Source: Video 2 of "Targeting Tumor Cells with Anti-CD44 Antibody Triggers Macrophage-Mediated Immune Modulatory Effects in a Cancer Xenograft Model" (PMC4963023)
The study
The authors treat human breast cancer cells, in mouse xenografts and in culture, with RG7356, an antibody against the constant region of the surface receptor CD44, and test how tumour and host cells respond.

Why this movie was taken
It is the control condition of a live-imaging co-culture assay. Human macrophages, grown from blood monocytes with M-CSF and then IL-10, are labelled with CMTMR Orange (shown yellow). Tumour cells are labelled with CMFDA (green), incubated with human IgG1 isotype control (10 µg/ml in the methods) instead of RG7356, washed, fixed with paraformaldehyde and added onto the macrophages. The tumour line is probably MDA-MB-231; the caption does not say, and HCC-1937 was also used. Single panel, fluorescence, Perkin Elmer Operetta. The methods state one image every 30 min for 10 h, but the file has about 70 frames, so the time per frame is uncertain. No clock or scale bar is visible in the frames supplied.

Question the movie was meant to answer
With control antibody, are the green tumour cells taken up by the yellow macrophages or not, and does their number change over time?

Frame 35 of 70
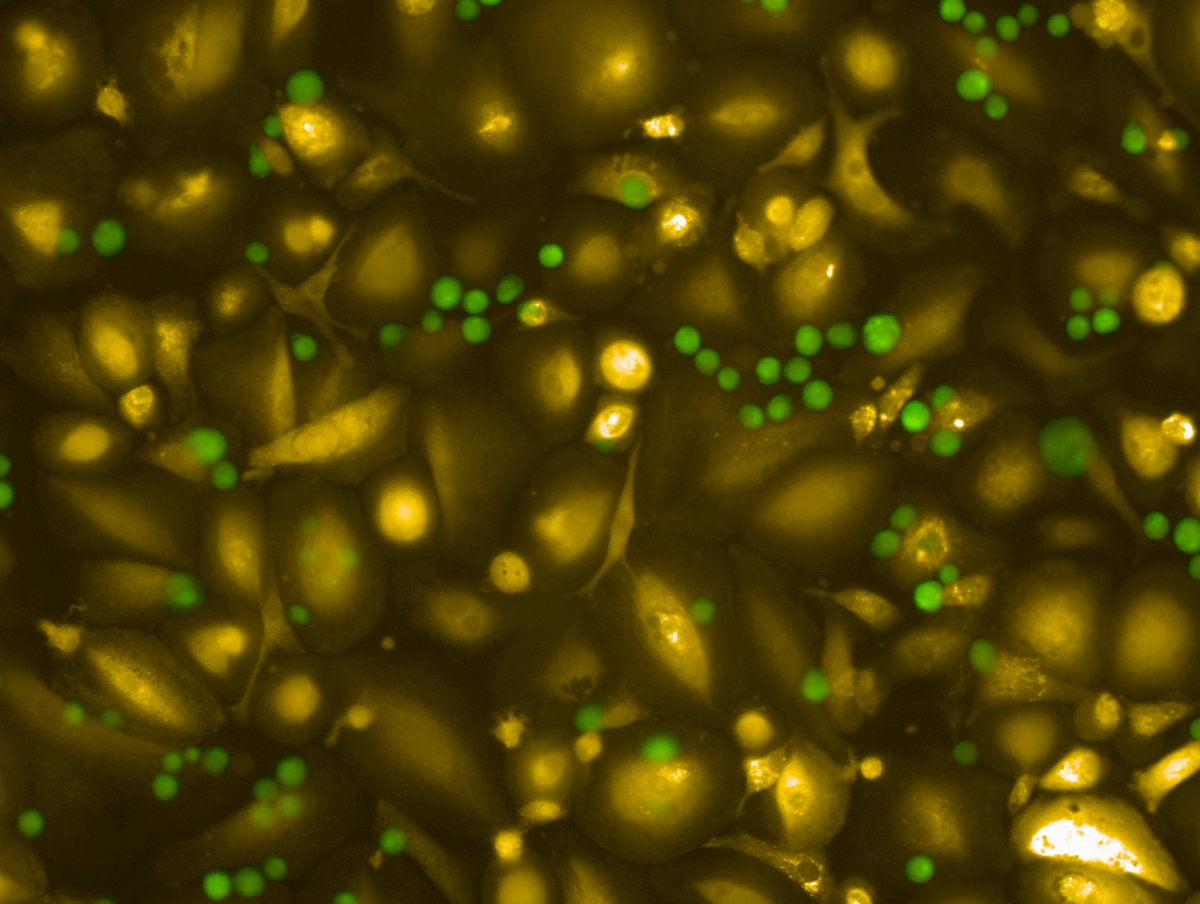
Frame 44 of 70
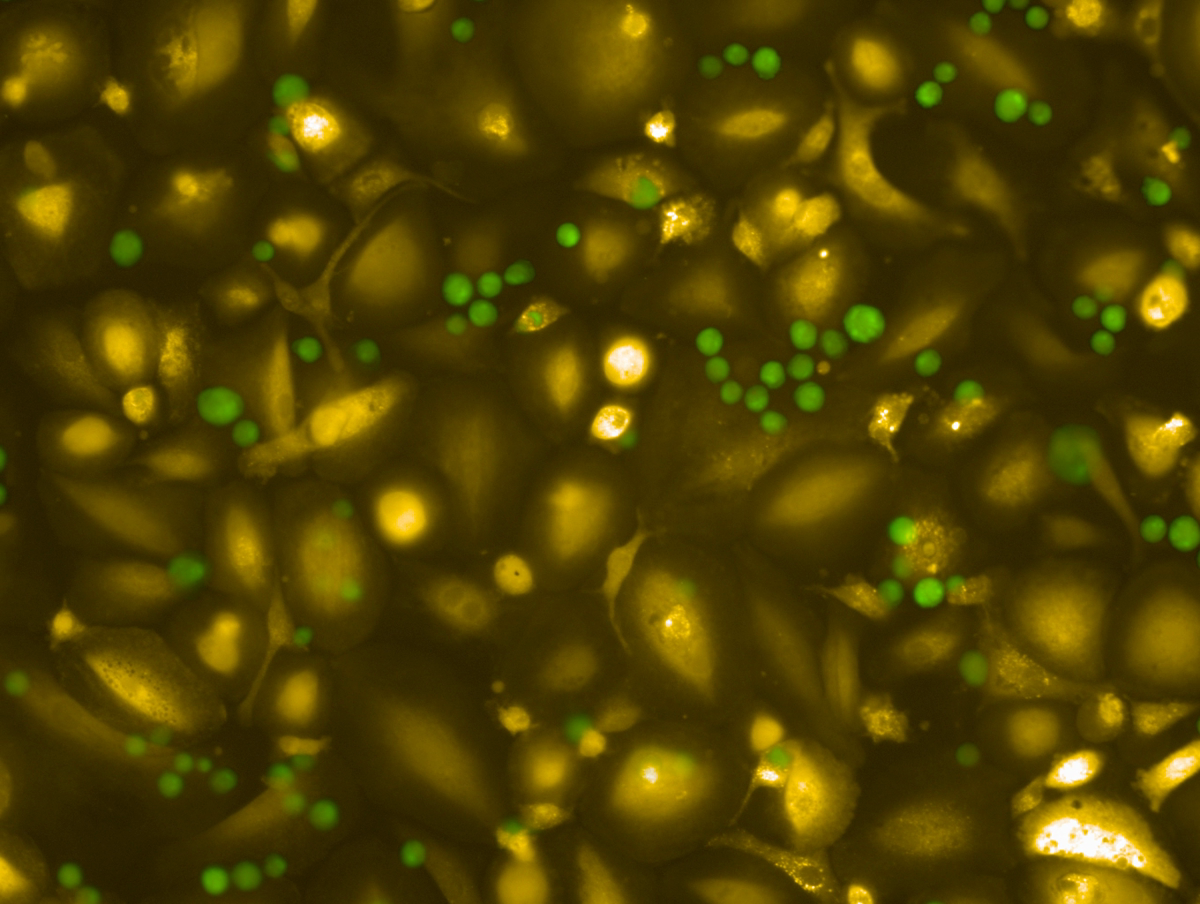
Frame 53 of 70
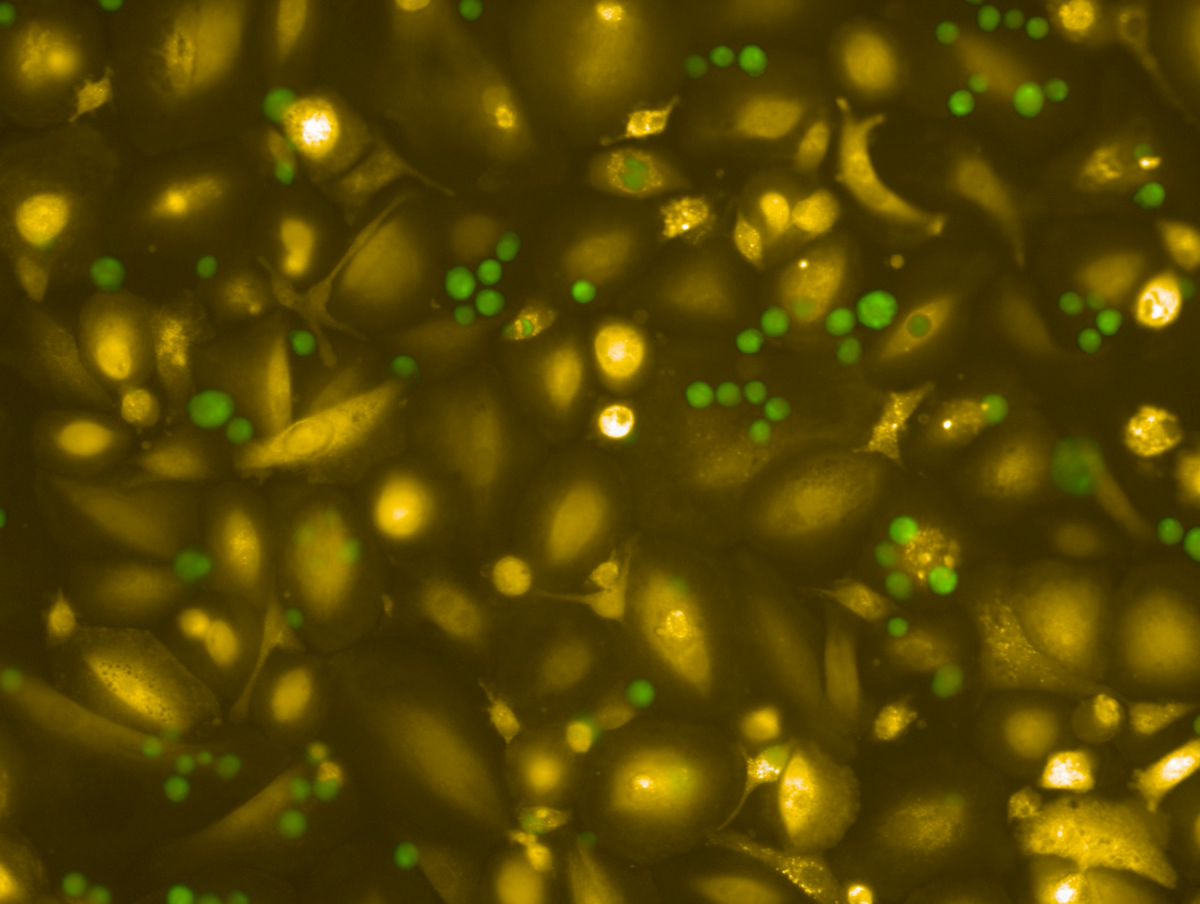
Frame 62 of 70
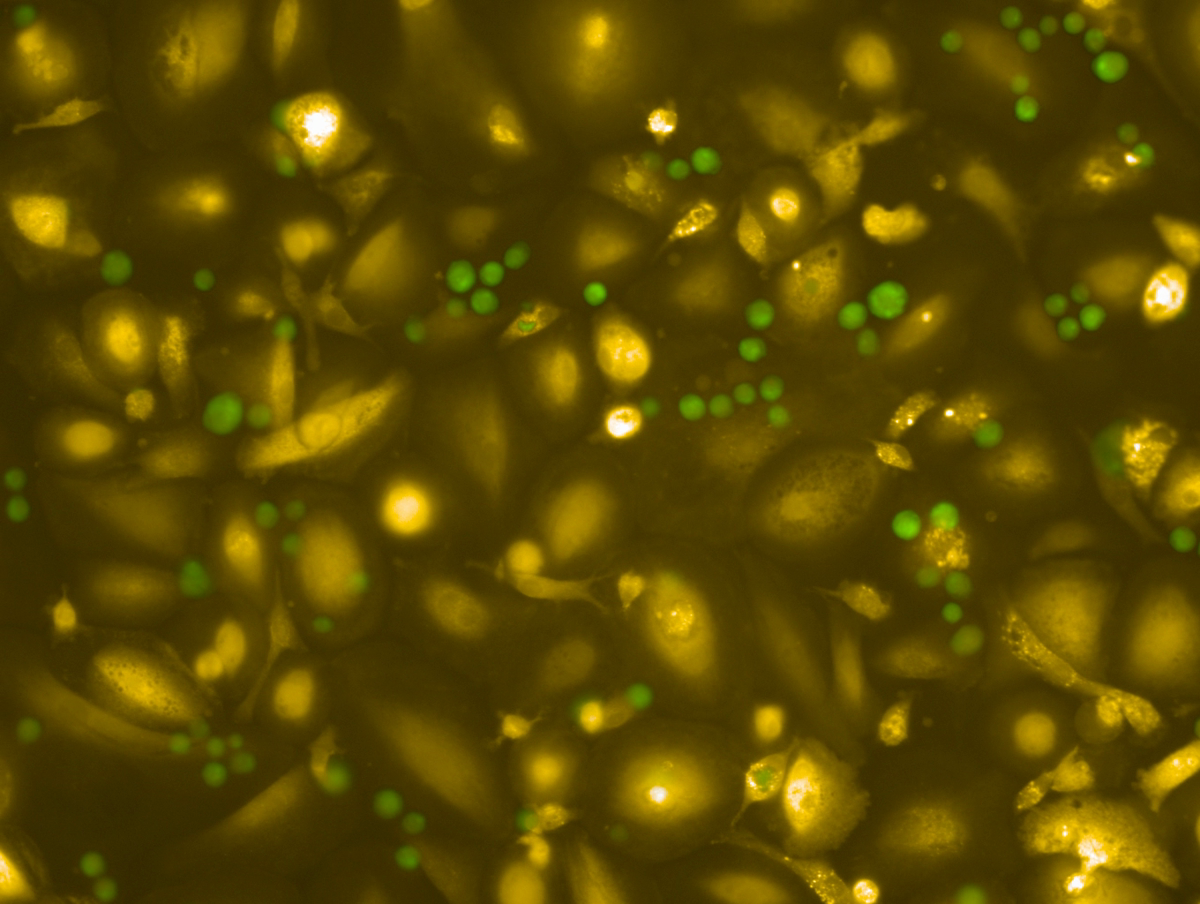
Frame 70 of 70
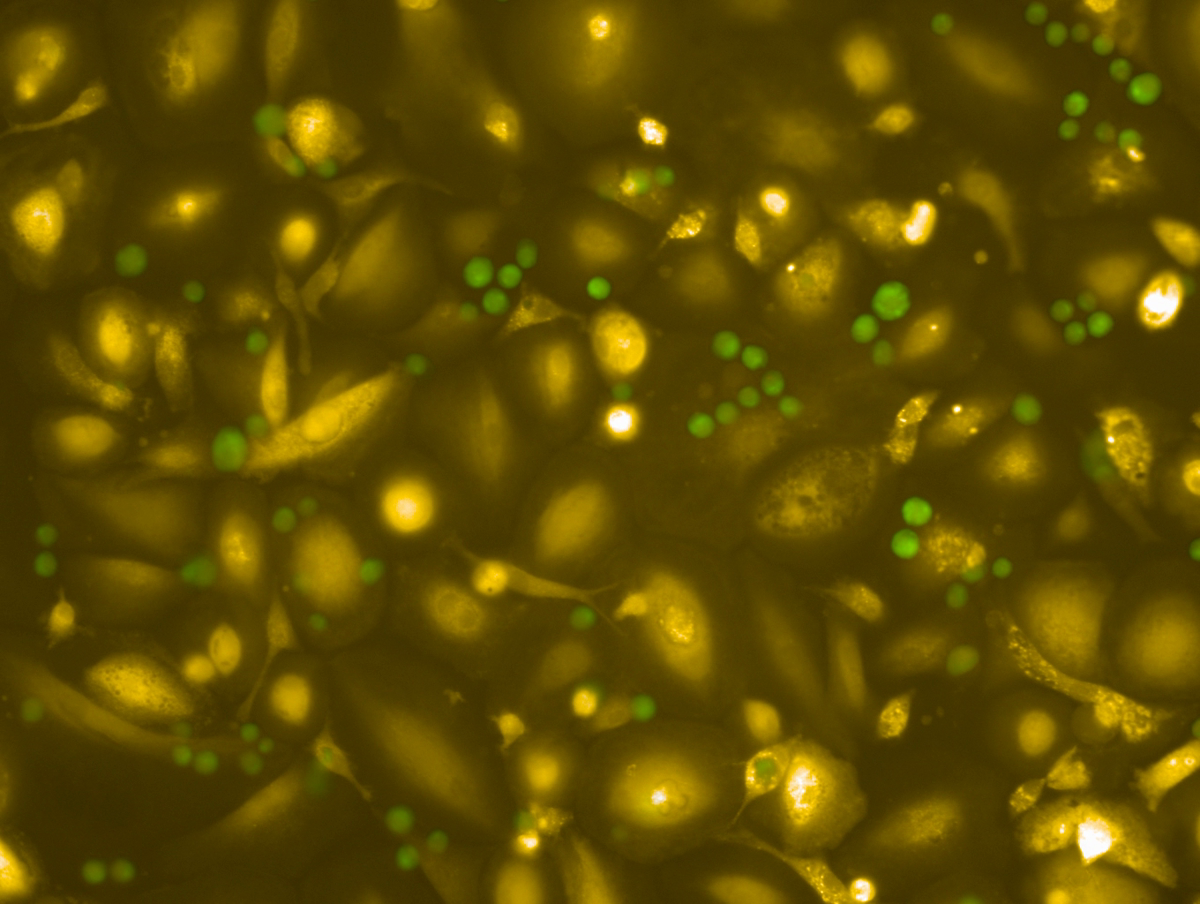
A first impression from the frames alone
Phagosome contents switch from CMFDA to CMTMR in about one frame, then compact to an intense spot. Frames: the rimmed disc is stable at 48-53. By 54 the CMFDA is almost gone and the pocket survives as a ring whose interior matches the surrounding cytoplasm. It then shrinks to a CMTMR-bright spot. The rounded macrophage repeats this (dim disc at 8, filled spot at 10, intense spot at 12-14). Known: acidification can quench fluorescein-type dyes, but quenching alone does not bring the macrophage's own dye into the lumen. Inference: a burst of lysosome fusion, brief loss of membrane integrity letting cytosol in, or collapse of the corpse. The ring persisting after the swap argues against collapse as the first step.

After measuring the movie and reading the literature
Some swallowed cells abruptly swap dyes, then shrink
In four cases across two movies, a tumour cell swallowed by a macrophage lost most of its green dye and filled with orange signal within one or two frames, then became a brighter orange spot; most other swallowed cells did not do this so clearly.

Human macrophages labelled orange were given fixed tumour cells labelled green. The first reader saw one swallowed cell swap colours within about a frame and shrink to an orange spot. The cause was not tested: there is no acidity, lysosome or membrane reporter here and no optical sectioning.

What is seen: four swallowed cells do this, three in the control movie and one in the anti-CD44 movie. In the spindle-shaped macrophage core green drops from 55 to 13 and core orange rises from 31 to 80 between frames 53 and 54, and orange reaches 181 by frame 60. It is not the usual fate: three of 61 automatically found candidate tracks are clear abrupt swaps, and the rounded macrophage adds one that the detector missed. Those numbers include false tracks and are not a rate.

Two details differ from the first description. Green had already about halved before the switch, and the ring is a darker gap around a bright core, clear in the spindle cell, weak in the third case.

What explains it? In both cells where I summed it, orange excess keeps growing after the switch, so simple collapse cannot account for the final spot, though it may give part of the first step. In the spindle cell the local host total stays constant while the corpse gains, but in the third case the total falls, so redistribution rests on one cell. Host cytoplasm did not turn greener in the two cells tested, which speaks against rupture, but weakly if green was also quenched; green specks beside the fourth case speak the other way. The likeliest account is ordinary maturation, with green dimmed by acid or digestion and orange brought by fusing host compartments. Dye transport from the cytosol remains possible.

The two changes are not locked together. One cell in the anti-CD44 movie turns orange over about 22 frames and passes its surroundings while still clearly green, and 14 tracks there stay orange-free for 20-69 frames.

The paper reports uptake and green-cell counts only; its Fig 5 and text contain no dye swap, and the text says control cells were not phagocytosed although at least three are here. The nearest work that I opened separates acidification from lysosome fusion using beads in epithelial cells. What remains is a clear view, in four cells, of a known process, with the source of the orange dye open. My abstract searches are a weak test of absence.

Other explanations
1. Transport of CMTMR conjugates from cytosol into the phagosome, about 18%. Fits gain from a diffuse pool; no inhibitor test, cannot be separated here.

2. Collapse of the corpse letting out-of-focus cytoplasm show through, about 12% as the main cause of the first-frame step. For: core matches cytoplasm at that frame, and the rim dims at once (A and C). Against: later core is about two to three times the surrounding cytoplasm. Needs optical sections.

3. Membrane rupture, about 10%. For: core about equals cytosol at first (A); no lasting gap in C; green specks in F. Against: gap in A, no green rise in host cytoplasm in A and C (if green also fades, this test is weaker). Needs a galectin reporter.

4. Bleed-through, compression, saturation or focus, about 5%. Against: opposite changes in two channels in 4 events, steady neighbours. B's late values are saturated and its frame 9 may be partly defocused.

One obligatory switch: does not hold. In S1 (140,100), orange passes local cytoplasm at frames 11-12 while green is still 94-85. This is one cell, in focus-limited widefield. A second slow cell, (377,745), never cleanly exceeded its surroundings and drifts in focus.

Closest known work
Nearest opened: PMC2699028 (passages). Same: acidification (3-4 min) and endosomal/lysosomal dye fusion (74-120 min) are separate steps of phagosome maturation. Differs: beads, epithelial cells. Left as new: only the near-simultaneous loss of corpse dye and gain of host dye in 4 whole engulfed cells.

PMC9184625 (passages): acidification of apoptotic-cell phagosomes in macrophages; no host-dye entry in what I read.

Abstract only, not opened: PMC11581207 (corpse membrane breakdown), PMC11024195 (ratiometric corpse probe), PMC8769646 (autophagosomes fusing to corpse phagosomes), PMC7946854 (review).

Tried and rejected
Full-resolution search for dark disc to bright spot: mostly false hits from free cells beside bright macrophages. S1 part failed to finish and was redone at half resolution.

Span of red-excluding tracks, median 6 frames (16 tracks, control) against 11 (45 tracks, S1): not read as a treatment effect; one field each, tracks break with focus or end with the movie.

Free corpses pre-stained by leaked dye: R/G 0.30-0.43 in control with a late rise at frames 60-70 (up to 0.43), and 0.31-0.49 in S1 on 1-5 cells per frame. Some late uptake or haze is not excluded, but there is no step.

Real time per frame not recoverable (30 min stated, 70 frames present).

My first draft said host dye total was constant in general and that about 40% of dye went to the corpse; narrowed to A.

